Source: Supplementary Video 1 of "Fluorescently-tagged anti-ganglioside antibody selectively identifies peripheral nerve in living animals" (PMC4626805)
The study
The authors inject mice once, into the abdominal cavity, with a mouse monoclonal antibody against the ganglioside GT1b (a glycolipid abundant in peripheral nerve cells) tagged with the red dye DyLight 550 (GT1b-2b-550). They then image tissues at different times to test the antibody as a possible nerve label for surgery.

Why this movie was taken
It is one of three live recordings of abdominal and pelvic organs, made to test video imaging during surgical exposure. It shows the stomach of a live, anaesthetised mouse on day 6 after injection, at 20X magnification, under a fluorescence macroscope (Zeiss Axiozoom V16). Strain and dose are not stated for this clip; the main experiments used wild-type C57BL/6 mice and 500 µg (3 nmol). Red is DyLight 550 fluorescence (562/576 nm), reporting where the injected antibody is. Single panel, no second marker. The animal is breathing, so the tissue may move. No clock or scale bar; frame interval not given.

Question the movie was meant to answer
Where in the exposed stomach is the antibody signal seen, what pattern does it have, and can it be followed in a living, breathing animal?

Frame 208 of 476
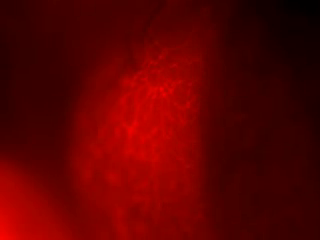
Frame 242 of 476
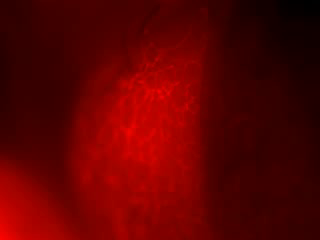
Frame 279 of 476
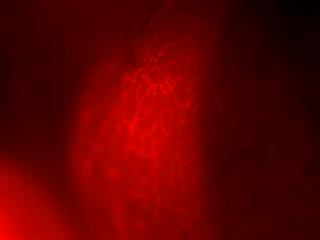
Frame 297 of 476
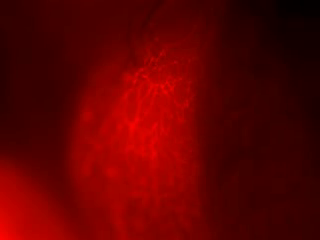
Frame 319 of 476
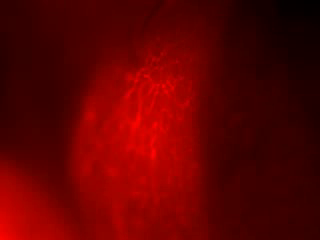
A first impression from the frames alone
Labelled mesh resolves into a ring-like hub with radiating spokes. Seen: the mesh looks like an irregular beaded patch at first. It later shows short spokes fanning from an arc around a dimmer centre, most clearly at 297-473, with longer limbs continuing into the body. Established: nerve bundles enter the gastric wall, often with vessels, and join the myenteric plexus; vessels also branch on entry. Inference: this could be an entry point for extrinsic nerve bundles, a vascular branching point, or a pucker where an attachment gathers the wall. The pucker idea could explain why the radial look strengthens as the lengthwise spacing shortens, although improving focus could too.

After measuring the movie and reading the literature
Stomach nerve mesh distorts into a rosette look
In one live mouse stomach, a glowing mesh that is probably nerve gradually comes to look like a ring with spokes, but the mesh was there from the start and this spot changes no more than many others, so nothing special needs to be there.

The strongest tests of a special hub came out against it. I carried the hub centre through the movie by optical flow, so that my eye did not choose it. The spokes below it became more radial, from 0.27 to 0.44, and all 8 tracked points agreed. But 26% of 193 other points in the same mesh gained more, and around the full ring the change was only 0.17 to 0.23. Nor did the hub gather more than its surroundings: its median area fell to 0.78 of the start, the same as elsewhere, and 24 of 48 other local fits shrank more. These fits overlap and come from one animal.

The pattern is still really there to see. In 16 of 16 sharp frames from 13 to 458 I could match, by eye, the same arc of bright nodes, short limbs beneath it, and open cell to its right. The mesh therefore did not form during the movie. Its arrangement shifted, and the arc's radius dropped from mostly 12-16 px to 9-11 px. With centres placed by eye, the lower fan's score climbs from 0.07 to 0.50, and blurring 4 late frames to the early focus leaves it at 0.39-0.42. Blur alone is thus unlikely, but the eye-placed centres exaggerate the change, and focus does improve through the clip. A fixed-box search peaked earlier, at 203-225.

A late score near 0.5 is within what an ordinary small-intestine lattice gives (95th percentile 0.56-0.58 in 3 of 3 frames). Any irregular mesh offers some rosettes. Neither of the two other movies shows one by eye; the bladder movie cannot test it, and there is no second stomach.

What is seen is a mesh, an image-plane deformation and a late rosette look. What is untested is the cause. The wall may be contracting, turning or tilting, and one camera cannot say which. Tissue identity is inferred: the intestine lattice looks like myenteric plexus, vessels are dark in Fig. 4b, and the antibody matches beta-III tubulin in bladder wall. An entry point or attachment remains possible, but no trunk is seen at the centre and no marker or anatomical landmark is available.

The paper reports strong stomach labelling and a 'nerve network' in the video legend. Fig. 2e adds radiotracer uptake. None of the six main figures viewed shows this stomach. The nearest outside paper opened describes straight extrinsic nerves entering human colon (PMC9752816). What remains is a description of one ordinary patch in one mouse, of low interest.

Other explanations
1) Extrinsic nerve bundle entry point (about 8%): for, longer limbs and faint strands reach the patch; against, no thick trunk is seen at the dim centre; untested by marker. 2) Local pucker at a ligament or adhesion (about 7%): for, the arc radius falls 12-16 to 9-11 px and a dark fold-like line lies at the upper left; against, the hub shrinks no more than elsewhere (24 of 48 fits shrink more), but a very local pull below flow resolution is not excluded. 3) Vascular branching (<5%): vessels look dark in the YFP stomach, Fig. 4b, and the antibody matches beta-III tubulin in bladder wall, Fig. 3c; both are indirect, with no CD31 here. 4) Focus alone (<5%): sharpness rises with the score, but blur-matched late frames keep a lower-fan score of 0.39-0.42; focus clearly contributes. 5) Compression or display artefact (<2%): seen in many separate exposures.

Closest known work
PMC4626805 (source, opened): same movie; reports the labelled nerve network, not the hub or its change. This is the nearest. PMC9752816 (opened, passages): extrinsic ascending nerves in human colon, 4 of 11 in one specimen traced to where they enter the wall; straight bundles, different organ and species. PMC10584867 (opened, passages): spinal afferents traced in rat stomach flat-mounts, reaching myenteric ganglia and muscle; passages read describe no rosette. PMC4630284 (opened, passages): guinea-pig gastric myenteric network deformed by imposed stretch or compression, ex vivo. Left as new: only a description of one irregular patch deforming in one live stomach; no new structure is shown.

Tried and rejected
Drifting-template patch tracking collapsed onto shared features. Unaligned dense flow failed: 80 of 504 points closed. One radial script printed nothing and was rewritten. Eye-placed centres gave a rise of 0.07 to 0.50, which flow-carried centres cut to 0.27 to 0.44. My earlier statement that the body shrinks more and the tissue just right of the hub does not shrink is withdrawn: the two flows disagree there (area 1.04 in a check against 0.68-0.86 in a check at x 170), and a check finds hub and elsewhere alike. Nine literature searches found no gastric rosette in the results returned.

